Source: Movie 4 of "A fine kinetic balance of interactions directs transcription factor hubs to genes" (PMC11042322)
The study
The authors use light-sheet imaging, single-molecule tracking and genomics in living early Drosophila embryos to study how the transcription factor Zelda behaves in nuclei, comparing normal Zelda with mutants.

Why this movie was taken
It is raw data for fast single-molecule tracking of ZF5, a Zelda mutant with two zinc-binding cysteines of the fifth zinc finger changed to serines, which stops it recognising its usual DNA motifs in vitro. The mutant, from germline clones, carries the photoswitchable tag mEos3.2. A weak 405 nm laser switches on a few molecules at a time and 561 nm excites them, so bright spots on the noisy grey background are candidate single molecules. One panel, 10 ms exposure, printed clock 0.00 to 2.00 s, scale bar 2 µm. The nuclear cycle is not stated for this movie.

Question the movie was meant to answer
How do individual mutant Zelda molecules move on a time scale of milliseconds?

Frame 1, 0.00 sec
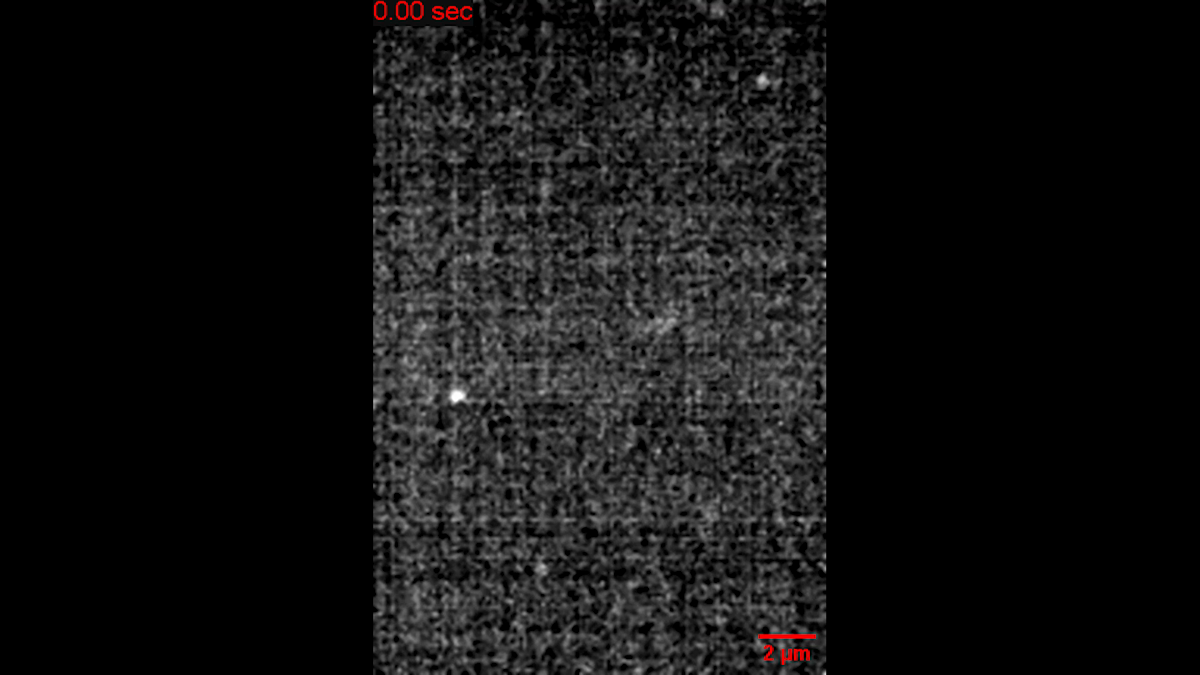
Zelda is the maternally supplied pioneer factor of the early fly embryo. It is known to bind its DNA motifs even within nucleosomes, helping to open chromatin so that the zygotic genome can switch on. Its C-terminal cluster of zinc fingers reads the motif, while long disordered regions support activation and hub formation. In nuclei, normal Zelda alternates between diffusion, brief nonspecific DNA contacts and longer specific binding. ZF5 cannot fold one finger around zinc, so the experiment asks what motion remains without normal motif recognition: free diffusion, or also slow, chromatin-associated stretches.

At the start, very few mutant molecules are detectable, as weak photoswitching intends; the dark majority of ZF5 is still present. One bright, compact spot and a dimmer one about 15 µm away are the clearest candidates, probably in different nuclei, although no nuclear boundary can be seen. A faint diffuse patch between them could be a fast or out-of-focus molecule, or just background. The bright spot's compactness suggests little movement during the 10 ms exposure, since a molecule diffusing at several µm²/s would spread over roughly half a micrometre. One frame cannot show whether it is bound; the following frames must show whether it stays, jumps or disappears.

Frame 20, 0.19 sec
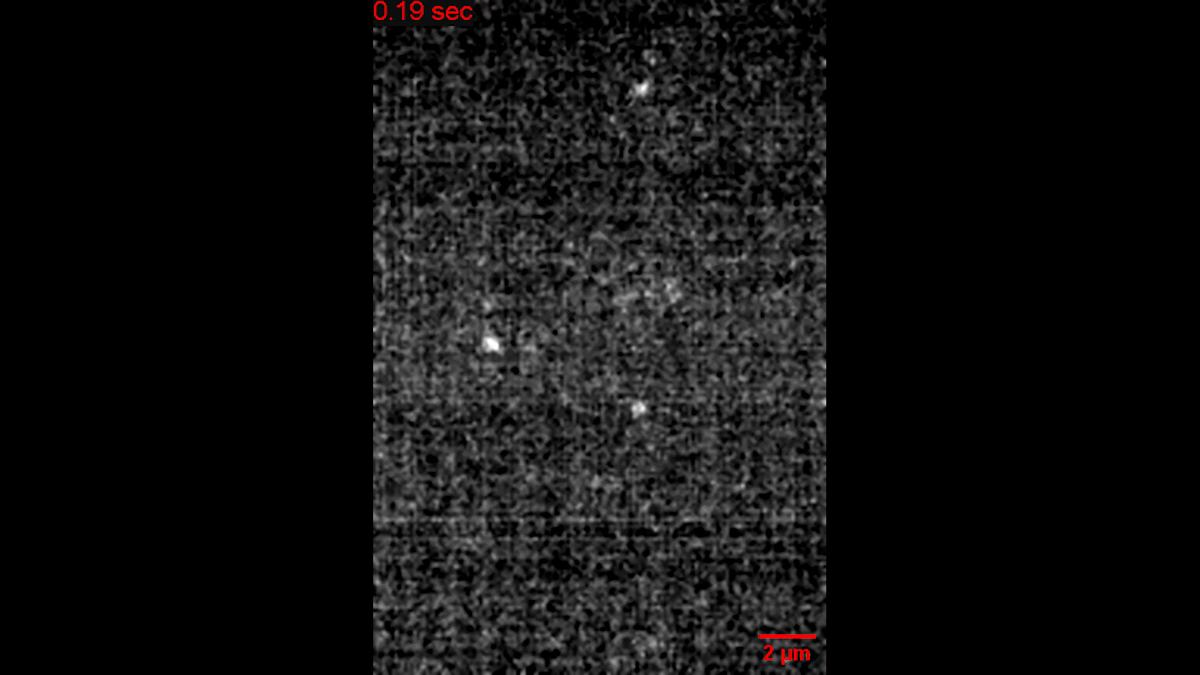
ZF5 molecules show more than one kind of motion, and some barely move despite the damaged motif reader. The brightest molecule keeps its place to within about 0.1 µm through 0.06 s and is gone by 0.07 s. The dimmer one, though flickering, stays within about 0.4 µm until 0.18 s. Free diffusion at several µm²/s would carry a molecule about a micrometre in 60 ms, so both were probably held on chromatin. Remaining zinc fingers touching DNA nonspecifically, or disordered regions binding partner proteins, could do this; these frames cannot separate them.

Another molecule, blurred and lower in the field, wanders about 0.6 µm from 0.06 to 0.16 s, suggesting slower, hindered motion. Several others show up only briefly, as expected of fast molecules leaving the thin focal plane, though blinking or bleaching also fits.

The bright spot now is probably not the first molecule. A second spot just over 1 µm from the first was already lit beside it at 0.03 s, and signal there at 0.07 to 0.09 s is followed, after one dark frame and a shift of about 1 µm, by the spot that stays put from 0.12 s. That could be a diffusing molecule being captured on chromatin, or a newly photoswitched one.

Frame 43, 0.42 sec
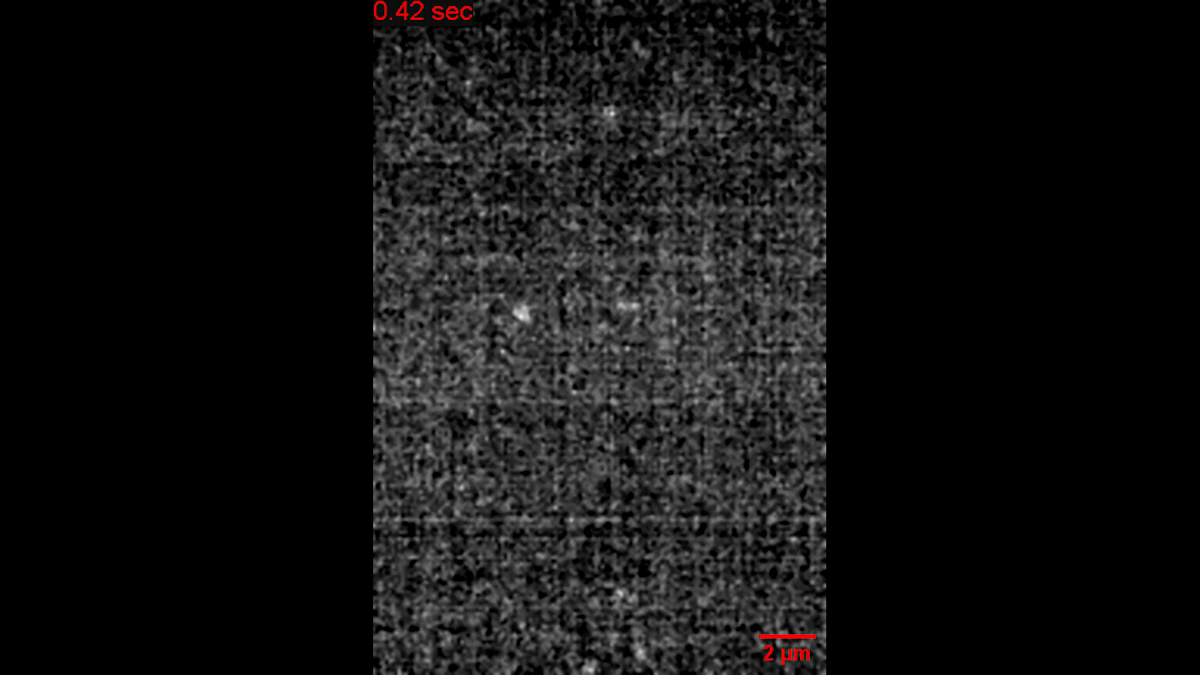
ZF5's visible holds end within a tenth of a second or so. The brightest molecule is still in place at 0.24 s and not clear at 0.25 s, so it stayed put for about 0.12 s. Another, lower and to its right, stays within about 0.25 µm from 0.18 to 0.23 s. Neither is a measured residence time: in 10 ms films of normal Zelda most bound molecules bleach before they unbind, although its specific binding lasts several seconds (PMC6307861). A compact spot about 1 µm from the brightest molecule is seen only at 0.23 and 0.24 s.

Near one end of the field, a molecule seen in nearly every frame from 0.19 to 0.28 s shifts about 0.2 to 0.3 µm between frames and ends almost 1 µm away, so it was probably one molecule diffusing at roughly 1 to 2 µm²/s.

Few molecules are detectable from 0.29 s and none from 0.33 to 0.35 s. Near the end of the field, a bright spot seen at 0.31 and 0.32 s is back within about 0.2 µm from 0.36 to 0.38 s, so a molecule may have stayed there and blinked, or a second one lit up nearby. The lull therefore probably reflects sparse photoswitching and blinking, not ZF5 leaving chromatin together. The compact spot now, about 1.5 µm from the lost bright one, is probably another molecule.

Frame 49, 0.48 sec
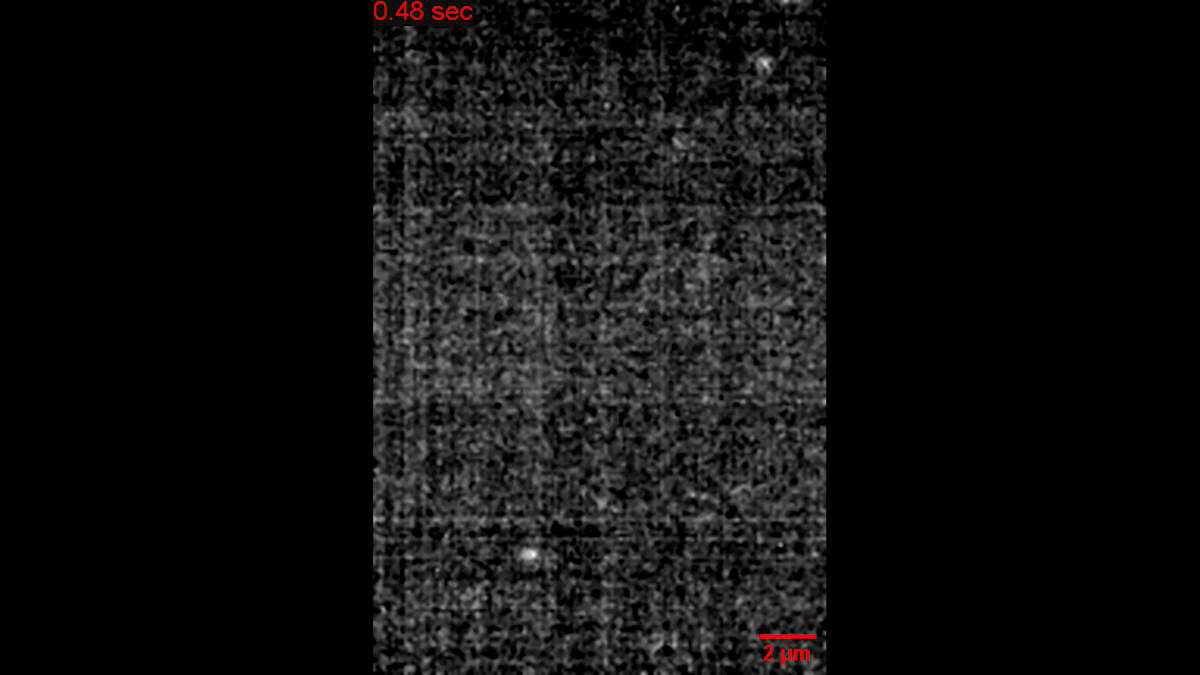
ZF5 molecules in neighbouring regions are moving differently over the same few tens of milliseconds. The compact molecule seen at 0.42 s was not fixed: through 0.45 s it moves about 0.2 to 0.3 µm per frame, ending roughly 0.6 µm away before it is lost. Such steps correspond to about 1 to 2 µm²/s, so it was probably diffusing slowly, perhaps hindered by crowding or fleeting chromatin contacts.

Toward the lower end, one molecule stays within about 0.1 µm from 0.42 to 0.44 s, and another within about 0.1 µm from 0.44 to 0.47 s, although faint at 0.45 s. These behave like ZF5 held on chromatin. A third creeps almost 0.3 µm between 0.42 and 0.44 s, which slow diffusion would also give. A blurred patch nearby shifts by half a micrometre or more between frames, suggesting faster motion if it is one molecule.

By 0.48 s these are no longer clear. A bright molecule appears where none was visible 10 ms earlier, probably freshly photoswitched or arriving from out of focus, and cannot yet be called bound.

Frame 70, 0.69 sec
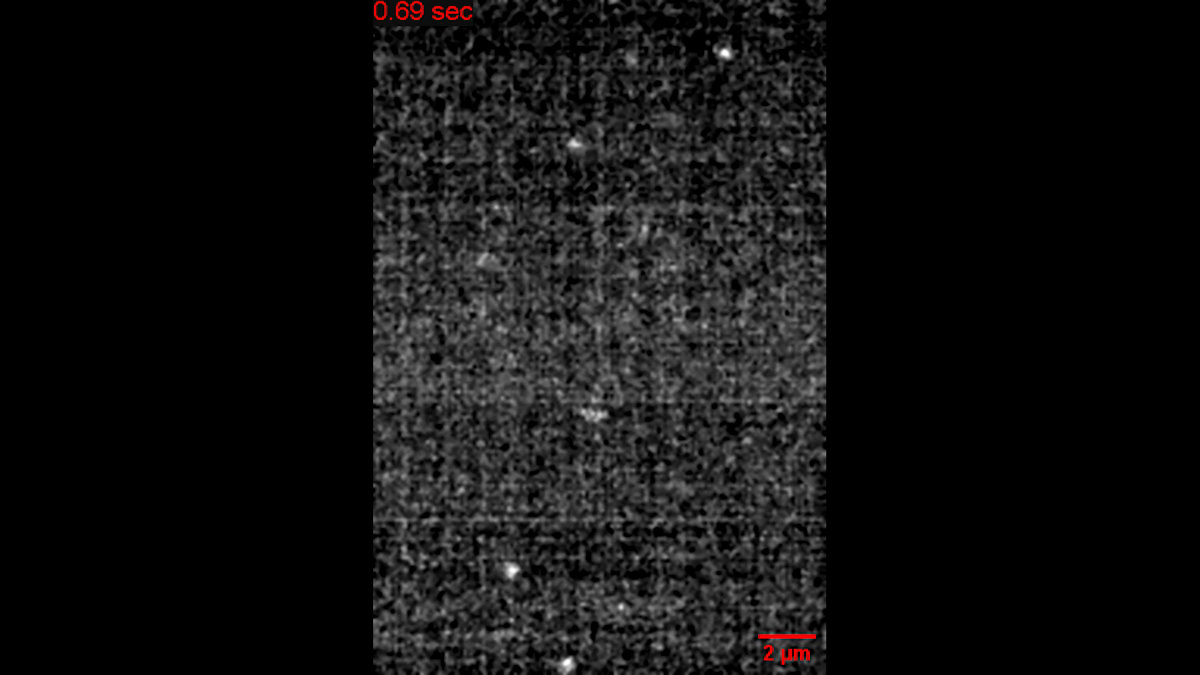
ZF5 molecules may be changing their motion within a single track. Near one end of the field, a probable single molecule shifts about half a micrometre between 0.48 and 0.52 s and stays within about 0.1 µm until 0.58 s. It then moves 0.3 to 0.4 µm per sampled interval, ending almost 1 µm away. That fits a brief chromatin hold followed by release into slow diffusion of roughly 0.5 to 1 µm²/s, if it is one molecule.

The bright molecule that could not be classified at 0.48 s is still in place at 0.52 s and lost by 0.55 s, so it was probably held briefly. Another, the brightest so far, keeps its place from 0.62 to 0.66 s. The spot now nearly 2 µm from it lies closer to its neighbour seen at 0.62 s, so this need not be a jump.

Elongated patches toward the other end at 0.58 s and in mid-field now suggest molecules moving during the exposure. More visible molecules now probably reflects chance photoswitching, not more binding.

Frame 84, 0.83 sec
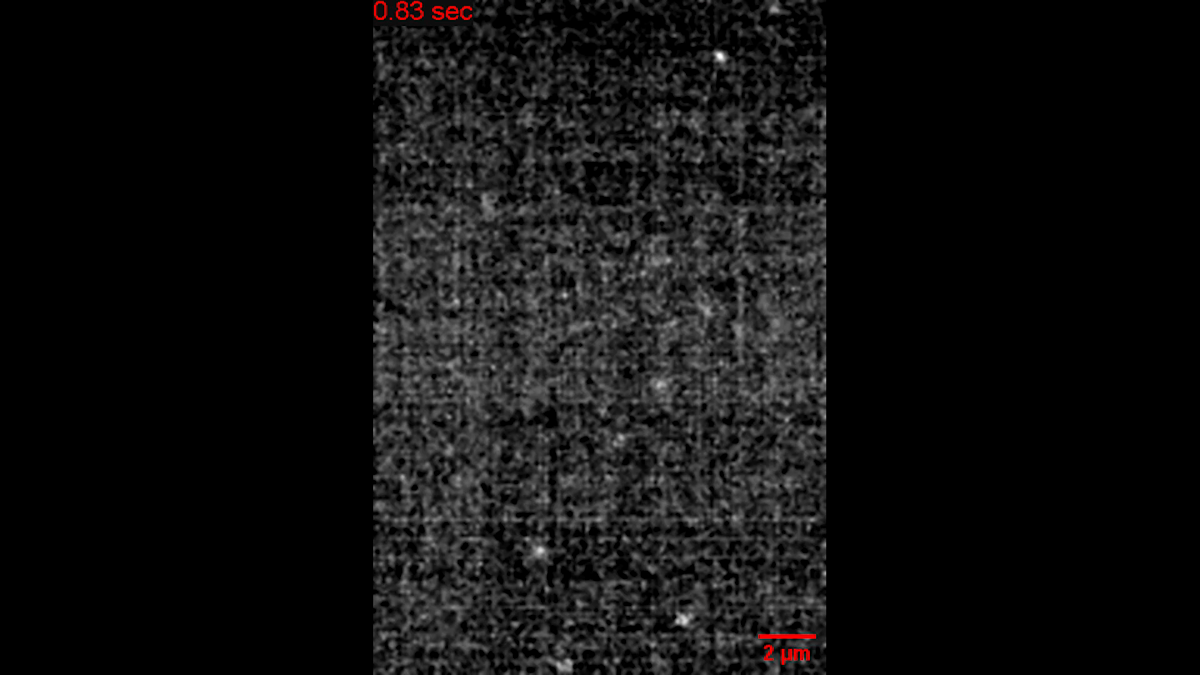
One ZF5 molecule probably slows again after its spell of diffusion. The bright molecule near the end of the field is the one that was moving up to 0.69 s: it shifts another 0.3 to 0.4 µm by 0.72 s, then stays within about 0.2 to 0.25 µm to 0.83 s, dimming at 0.74, 0.75 and 0.81 s and recovering. Free diffusion at 1 µm²/s would carry it about 0.7 µm in that time, so it was probably caught on slowly moving chromatin. Pausing, moving and pausing again within one track is what repeated short sampling of chromatin would look like, though exchange with another molecule cannot be wholly excluded.

At the lower edge, another spot keeps within about 0.2 µm of one place throughout these 0.14 s. It nearly fades out from 0.74 to 0.77 s, so blinking or small axial movements are likely, and replacement is possible.

Shorter stops also recur. Within a lower region about 1.5 µm across, spots appear for about 20 to 30 ms or more at four successive sites. Two are visible together at 0.81 s, so at least two molecules are involved, and the site changes need not be jumps. Mid-field, others appear and vanish between samples, consistent with a mobile fraction.

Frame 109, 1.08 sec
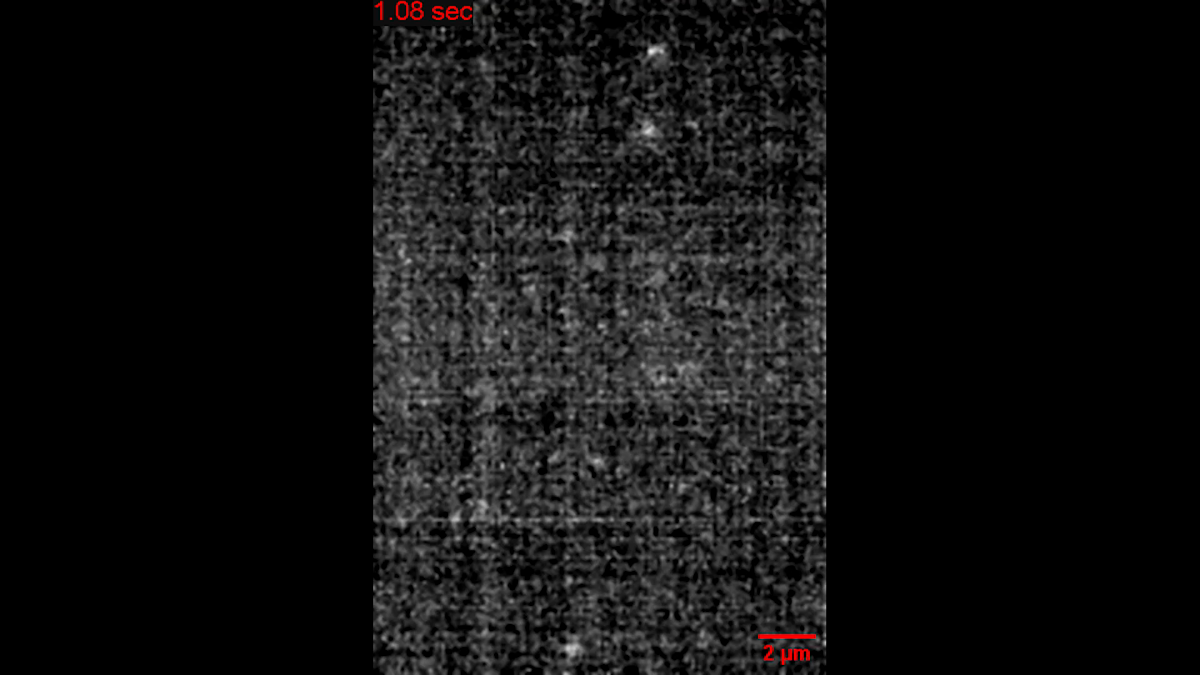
Some ZF5 molecules, or successive ones at the same place, remain confined for a few tenths of a second. The lower-edge spot, present since about 0.69 s despite a dim spell, stays within about 0.4 µm until 0.99 s, so this probable chromatin hold may last about 0.3 s. A spot about 0.75 µm away is then nearly still from 1.02 to 1.08 s. One molecule may have let go and been recaptured, but a second switching on nearby fits equally well. Farther up, another stays within about 0.2 µm from 0.85 to 0.93 s.

The bright molecule near the opposite end is replaced rather than released: at 0.84 s it and a second spot about 1 µm away are lit together, and only the second continues from 0.85 s.

Mid-field, signal moves at roughly 1 µm²/s until 0.99 s, looking smeared at 0.96 s, yet stays within about 1.3 µm through 1.08 s. This suggests slow, perhaps confined diffusion, or several molecules visiting one region. A bright pair nearly 2 µm apart appears at 1.03 s and is gone by 1.07 s. One member stays within about 0.2 µm throughout, like a brief hold, while the other wavers by about 0.4 µm.

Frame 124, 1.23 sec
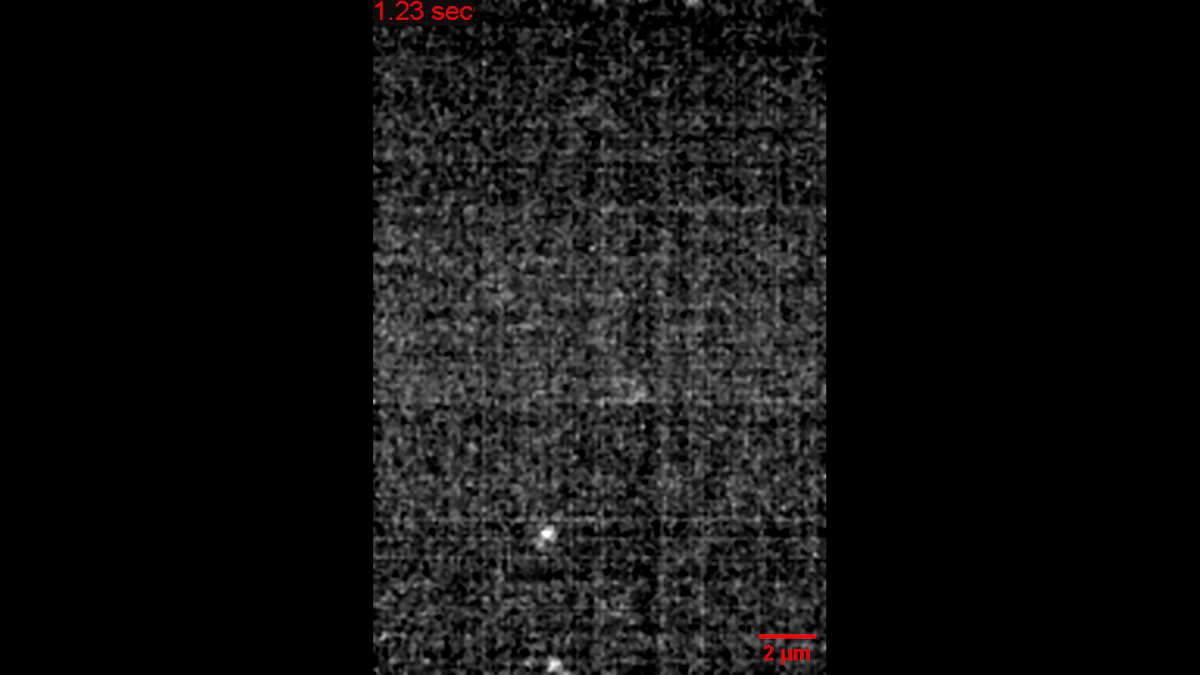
Toward the lower edge, two ZF5 molecules are held at separate sites at once. The one nearly still since 1.02 s keeps its place within about 0.25 µm until 1.19 s and is gone at 1.20 s, a hold of about 0.17 s. From 1.13 s a second appears about 0.9 µm away, and signal recurs within about 0.2 µm through 1.23 s, though weak or missing at 1.18 s. Since both are visible together at 1.13 and 1.16 s, the second is not simply the first after release.

Just inward, spots lie 0.8 µm and then 1.3 µm apart between samples up to 1.18 s, but only 0.2 to 0.4 µm apart afterwards. That could be fast diffusion slowing on chromatin contact; the 1.3 µm step in 20 ms makes replacement more likely.

Mid-field, a molecule stays put from 1.13 to 1.16 s before a neighbour joins, and neither is clearly held afterwards. Near the opposite end, signal is lit in most frames from 1.12 to 1.20 s and wanders within about 0.6 µm, its steps not adding up. If it is one molecule, it is loosely confined there rather than returning to a single fixed point.

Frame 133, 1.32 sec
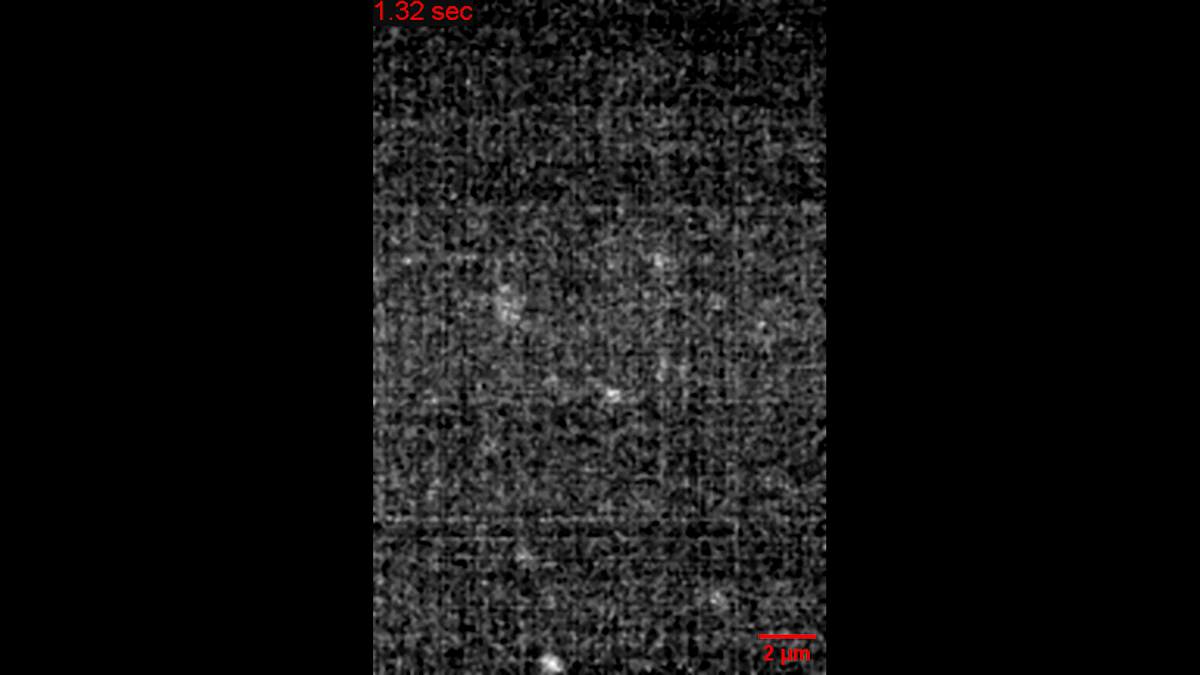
ZF5 molecules keep showing distinct motions side by side, the pattern expected if the mutant still makes chromatin contacts but also diffuses. At the lower edge, the second molecule noted earlier stays within about 0.2 µm until 1.32 s, dim at 1.29 s, extending its probable hold to about 0.19 s or longer.

Just inward, the bright molecule creeps about 0.5 to 0.6 µm between 1.23 and 1.30 s, too far for a rigid hold. It is still visible at 1.31 s about 0.3 µm farther on, and at 1.32 s another 0.5 µm away, so it was more probably speeding up than being replaced. Right of mid-field, another is nearly still from 1.24 to 1.26 s, then moves 0.3 to 0.4 µm per frame to end almost 1 µm away by 1.29 s. Steps of that size correspond to about 3 µm²/s, resembling release from a brief contact.

Nearer the opposite end, a molecule appears by 1.28 s, stays put within about 0.1 µm to 1.30 s and is gone at 1.31 s: unbinding, blinking or bleaching. A diffuse patch about 1.5 µm long, seen at 1.31 and 1.32 s, is probably a fast or out-of-focus molecule.

